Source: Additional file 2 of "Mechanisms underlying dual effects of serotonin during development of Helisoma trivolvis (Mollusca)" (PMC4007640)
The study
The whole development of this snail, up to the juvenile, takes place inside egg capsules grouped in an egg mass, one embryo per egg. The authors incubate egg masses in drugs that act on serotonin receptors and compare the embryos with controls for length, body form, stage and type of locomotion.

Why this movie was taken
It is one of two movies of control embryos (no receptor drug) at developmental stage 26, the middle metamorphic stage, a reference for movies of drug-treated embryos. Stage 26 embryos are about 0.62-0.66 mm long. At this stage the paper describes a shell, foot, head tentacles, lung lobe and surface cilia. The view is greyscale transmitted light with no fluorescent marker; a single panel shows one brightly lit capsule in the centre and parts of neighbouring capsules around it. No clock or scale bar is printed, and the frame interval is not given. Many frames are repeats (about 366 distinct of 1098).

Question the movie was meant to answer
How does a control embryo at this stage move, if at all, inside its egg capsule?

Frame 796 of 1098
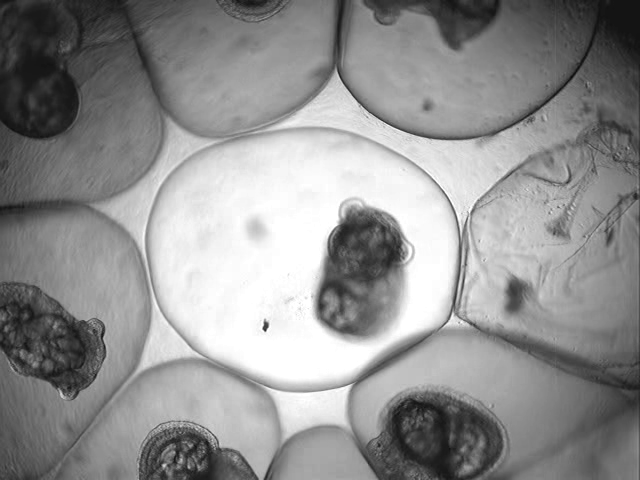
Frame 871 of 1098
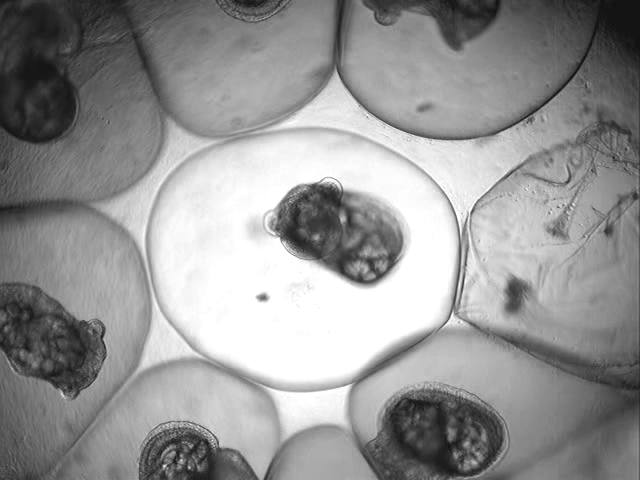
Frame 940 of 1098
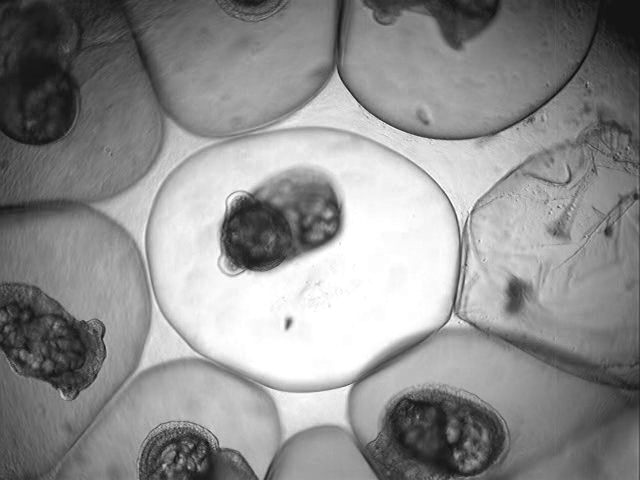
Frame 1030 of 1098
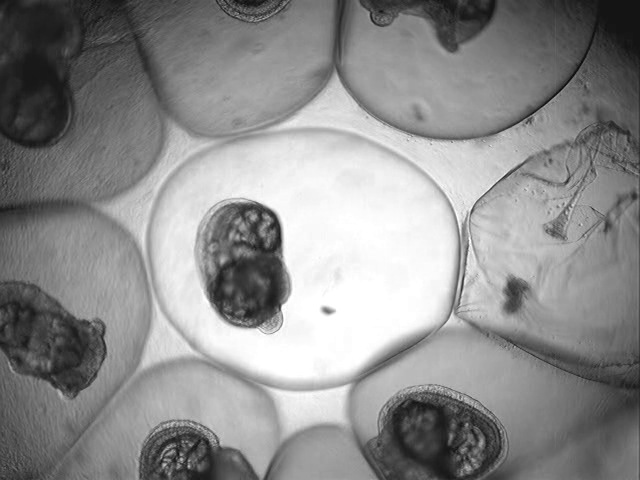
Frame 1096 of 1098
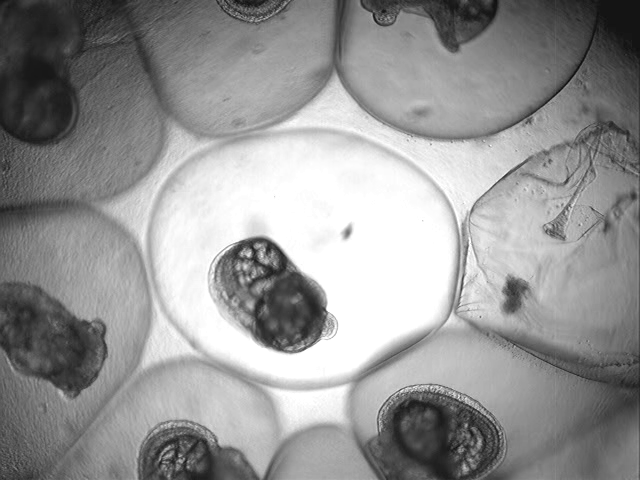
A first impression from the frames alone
Loose particle speeds up sharply while the embryo does not, suggesting ciliary pumping separate from swimming. The particle covers about twice as much ground between 1033-1064 and 1064-1096 as it did between 1002 and 1033, while the embryo's advance rises only modestly. By the end the particle moves about twice as far as the body and in the opposite direction along its inner flank. Water simply displaced by a body should not return faster than the body moves. The particle may have entered a stronger stream next to a ciliated surface, or the ciliary beat may have risen without a matching gain in thrust. In earlier Helisoma embryos serotonin raises ciliary beating, so fluid speed could be a drug readout that body speed misses. Cilia are not resolved here.

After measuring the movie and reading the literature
Snail embryo's capsule fluid can outrun its swimming
Once, near the end of this movie, a loose speck in a snail egg capsule speeds up to about twice the embryo's pace; the fluid is probably stirred by the embryo's cilia, as the authors already say, but the movie cannot tell whether the speck met faster water or the cilia beat harder.

What cannot be decided comes first: these movies do not resolve cilia or depth, so the test that would separate a faster place in the flow from a faster ciliary beat could not be run. The one indirect check, a second tracer, came out partly against my preferred reading.

Inside its capsule this control snail embryo swims in circles, and a loose speck shows how the fluid moves. Tracking confirms the reader's observation, as one event in one embryo. Over three windows from frame 1003 the speck moves 17, 38 and 44 px and the embryo 18, 15 and 25 px. The rise is smooth, far above tracking jitter, and free of drift. Playback is excluded, because the embryo does not quicken when the speck first does.

The context is less striking. The speck circles the capsule centre in the same sense as the embryo, on the opposite side, hence the opposite direction. Earlier it was usually the slower of the two, and their speeds were moderately coupled (correlation 0.55). It was nearest the embryo at frame 1035 and accelerated while moving away, which does not fit capture by a stream hugging the surface, at least in projection. Its contrast recovered beforehand at about steady focus, suggesting a shift in depth. A faint patch of debris on an inner arc is slower, which shows a gradient, but it quickens by similar factors, which suits a general strengthening of the flow. I put the gradient at about 55% and a change in beat or pattern at about 30%.

The premise that fluid cannot return faster than the body is right for a dragged object, not for a body driven by surface cilia.

Among three other movies, one shows a measured speed-up: in an anchored, 5-CT-treated embryo a debris cloud goes from 0.30 to 0.98 px/frame with the body almost still. That shows fluid speed and travel can separate, not why. The RS67333 swimmer shows none, and the gliding control could be judged only by eye. The claim therefore covers one of two swimmers.

The paper already says that surface cilia mix capsule fluid in an attached embryo, and that serotonin-driven rotation mixes it; Figures 1 and 2 show no flow measurement. Related decoupling is published for snail larvae and confined algae. What is new is a measured ratio from one episode. Beads in three dimensions with high-speed imaging of cilia would decide the cause.

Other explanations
1. Rise in ciliary beat, or a shift between ciliary fields, without matching immediate thrust (about 30%). For: 2 of 2 tracers speed up in the same windows by similar factors, and the embryo quickens after 1063. Against: the embryo does not quicken for the first 30 frames, when the particle gains most; cilia are unresolved; the second tracer is diffuse.
2. Sinking or rising particle seen in projection as the main cause (about 8%). For: contrast recovers at about steady focus. Against: smooth in-plane curve shared with the second tracer.
3. Passive return flow pushed by the body (about 5%). Against: the ratio reaches 2.5 and changes at near-constant body speed.
4. Playback, splice, drift or tracking artefact (about 2%). Against: smooth steps, drift 0.4 px or less, jitter 0.3 px, body not speeding at the same time.

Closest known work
Nearest: PMC4007640 (opened; the source): same species and stage, already credits surface cilia with mixing capsule fluid in an attached embryo; has no tracer speed. What is left as new: a measured tracer/body speed ratio for one free-swimming control embryo, with one episode up to about 2.5.
PMC3867405 (opened passages): in Crepidula veligers swimming speed does not correlate with ciliary beat frequency; same warning that body speed is a poor readout of ciliary work; differs in free larvae and in measuring beat, not capsule flow. It cites Emlet 1990 on flow around tethered larvae (not opened).
PMC8758135 (opened passages): confined Chlamydomonas swim slowly yet advect tracers more, with reversed vortices; same decoupling, different organism, scale and wall friction.
PMC5531833 (abstract only): coordinated ciliary arrests in Platynereis; bears on the beat-change rival only.

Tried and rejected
Automatic tracking of S1 debris failed (embryo outline jumps, tracer confused with fixed marks), so S1 is by eye only and not counted. First S3 attempts failed and were redone. The first-lap particle in the main movie (frames about 271-631) is out of focus and then hidden behind the embryo, so there is no repeat at the same phase. Whole-track correlation of particle and embryo speed is about zero (-0.03), but 0.55 over frames 785-1003 and 0.20 over 1003-1091: for most of the track the two are coupled, which speaks against a general independence of pumping and swimming. My first draft said S4 shows that position alone can cause the speed-up, and that its cloud crosses the flank; S4 does not separate place from beat and the cloud moves away, so both were withdrawn. The last points of the smoothed speeds in a check fall because of the edge filter and were ignored. Searches did not return the Helisoma hypoxia/rotation papers the source cites; they are known here only through its text.

